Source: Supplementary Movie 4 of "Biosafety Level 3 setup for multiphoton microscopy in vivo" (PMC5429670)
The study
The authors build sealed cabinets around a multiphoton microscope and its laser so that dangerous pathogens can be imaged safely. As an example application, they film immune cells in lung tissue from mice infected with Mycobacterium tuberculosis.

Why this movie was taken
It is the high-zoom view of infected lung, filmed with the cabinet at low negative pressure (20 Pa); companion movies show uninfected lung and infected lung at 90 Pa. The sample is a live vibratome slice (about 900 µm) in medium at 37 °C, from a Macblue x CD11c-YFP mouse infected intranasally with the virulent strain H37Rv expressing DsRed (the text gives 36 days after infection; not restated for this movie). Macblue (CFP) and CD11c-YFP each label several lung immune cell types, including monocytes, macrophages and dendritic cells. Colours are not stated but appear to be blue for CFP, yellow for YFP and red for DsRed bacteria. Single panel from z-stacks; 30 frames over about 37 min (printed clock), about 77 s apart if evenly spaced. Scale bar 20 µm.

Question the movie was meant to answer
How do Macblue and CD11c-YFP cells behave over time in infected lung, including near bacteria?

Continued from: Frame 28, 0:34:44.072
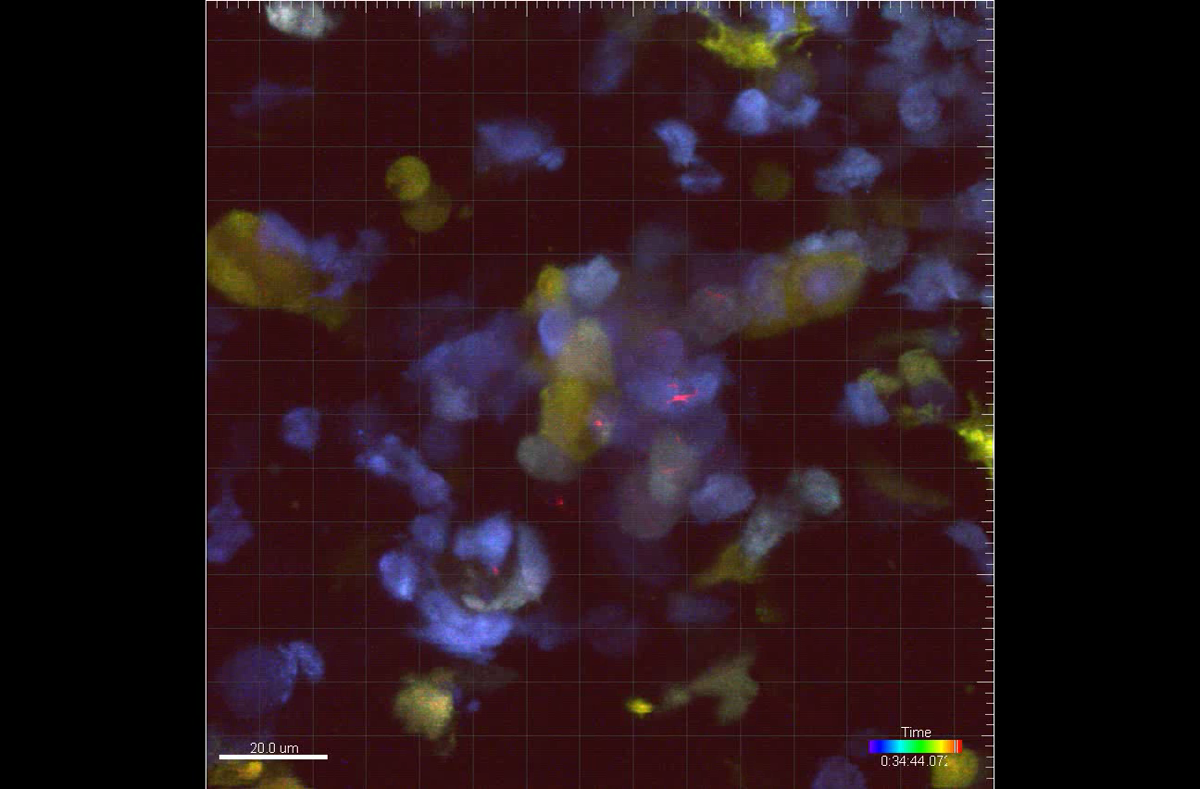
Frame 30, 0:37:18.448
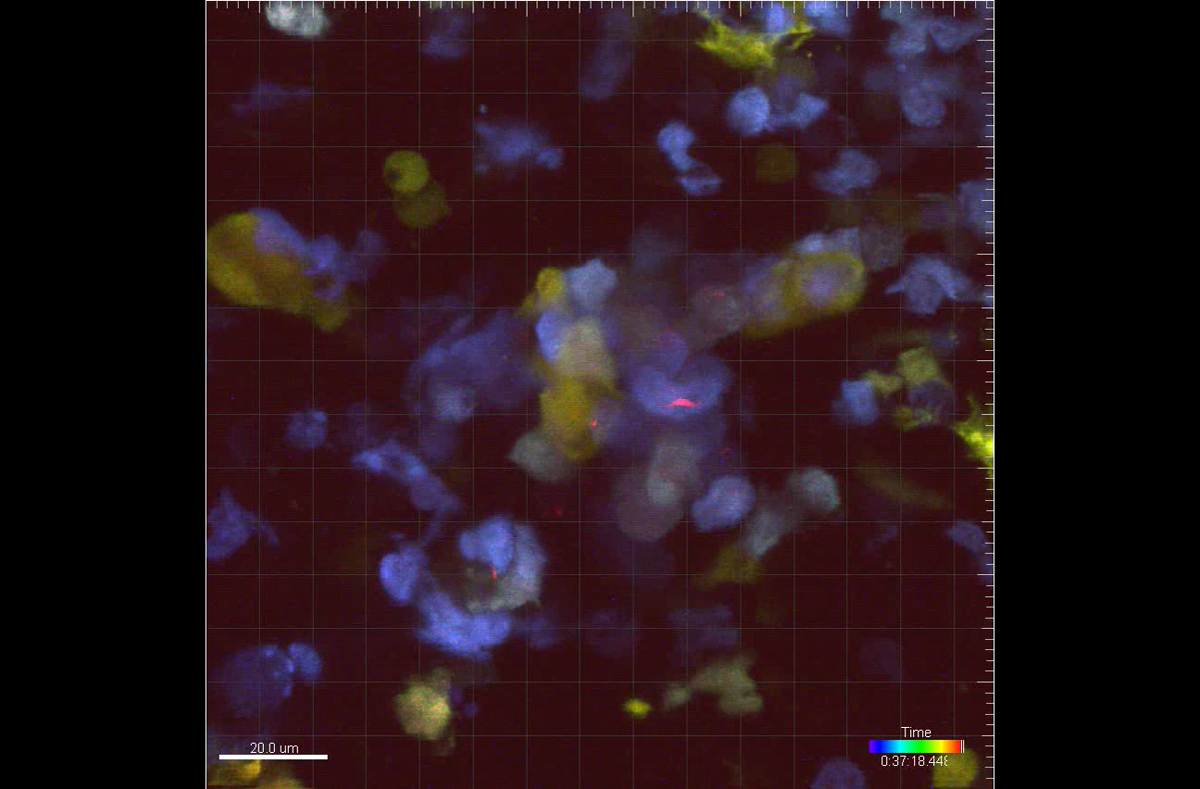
The phagocytes around the dark space close up again around their bacillus. The CFP cell bulges into the space and the dual-labelled cell broadens from a crescent, so the cleft I described between them narrows to a seam and was only a transient gap. The bacillus, now turned more upright, lies at their inner edges. They could be starting to engulf it, but uptake is still not shown.

The CFP body bridging to the ring loses its rounded form by 36:01, leaving a thin strand from the elongated CFP cells by 37:18. This faint cell has stretched out of the same gap once before, so it probably stretched or sank out of depth again.

In the core, the rods gather into one bent bundle along the edge of their CFP host, while those over the lower pale cell fade, again suggesting reorientation or depth shifts. The DsRed trace below the aggregate dims but persists.

Over 37 minutes, the lesion behaves as a cohesive but restless cell community. Most infected hosts stay put and reshape, and so do most cells outside it; only a few cells make excursions of several micrometres, and bacteria trigger no obvious mass recruitment.

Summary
Mononuclear phagocytes contain *M. tuberculosis* by packing around infected cells, but the same lesion can shelter the bacilli. Here, an aggregate of CFP- and YFP-positive cells was already established at 0:00, with DsRed rods among or over them. Over 37 minutes most of its cells stayed in contact, shifting only micrometres while reshaping, probably through actomyosin contraction and protrusion. A central YFP cell turned from smooth to angular by 29:35.

Most cells outside also stayed in place, but a few moved or remodelled strongly. One CFP cell rounded by 3:51. An outlying two-lobed YFP body jumped about 6 µm by 5:08 and resolved into two discs by 19:17, probably two adherent cells. A faint CFP cell beside the ring shifted about 8 µm and returned (27:00 to 33:26). One infected CFP cell at the aggregate's edge dimmed gradually, then lost its CFP between 20:35 and 23:09, leaving a faint bacterial trace, consistent with lysis. Cells around a dark space ruffled and rearranged beside a bacillus, without proven uptake. Rods turned and clustered within stationary hosts, with one bright bundle remaining in the core at 37:18.

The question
Partly. Both reporter populations remain alive-looking and active in infected lung, mostly reshaping in place. Typical displacement is similar inside the bacteria-rich core (about 0.7 to 1.7 µm in 8 minutes) and outside it (0.7 to 1.0 µm), so there is no sign that bacteria hold the core cells still. No mass recruitment toward bacteria and no clear engulfment appear.

In the companion uninfected lung, cells shift less still, about 0.3 µm in 8 minutes, so staying in place does not require infection; one slice each cannot show that infection raises motility. Fewer rods are visible late, but red signal falls steadily even in cells without visible bacilli, so bleaching and depth shifts could explain it and killing cannot be inferred. Overlapping reporters prevent assigning behaviours to cell types.

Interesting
First, the edge cell lost most of its remaining CFP within about 77 seconds and the rest in the next frame, while a DsRed trace persisted to 37:18. This could be necrotic release of bacilli. Confidence is moderate to low, since depth change or slicing injury could do the same and the slice shifted slightly then. A membrane-impermeant dye, deeper stacks and an ESX-1 mutant would test it.

Second, one rod near the ring covered 5 to 7 µm between some frames (3:51 to 7:43), far faster than rods in the core. A motile host, the faint CFP cell or an unlabelled leukocyte, may have carried it. Confidence is moderate that it travelled, because frames are 77 seconds apart and it then faded, and low on the carrier. Faster imaging with labelled neutrophils would test it.

Third, below the ring, a CFP body touching a YFP cell keeps its size until about 11:34, then shrinks, lies beside small CFP fragments by 14:09 and is nearly gone by 37:18, while the YFP cell remains. It may be a dying cell being cleared by efferocytosis. Confidence is low; CFP inside the YFP cell is unproven. Annexin V, three-dimensional colocalisation and phosphatidylserine blockade would help.

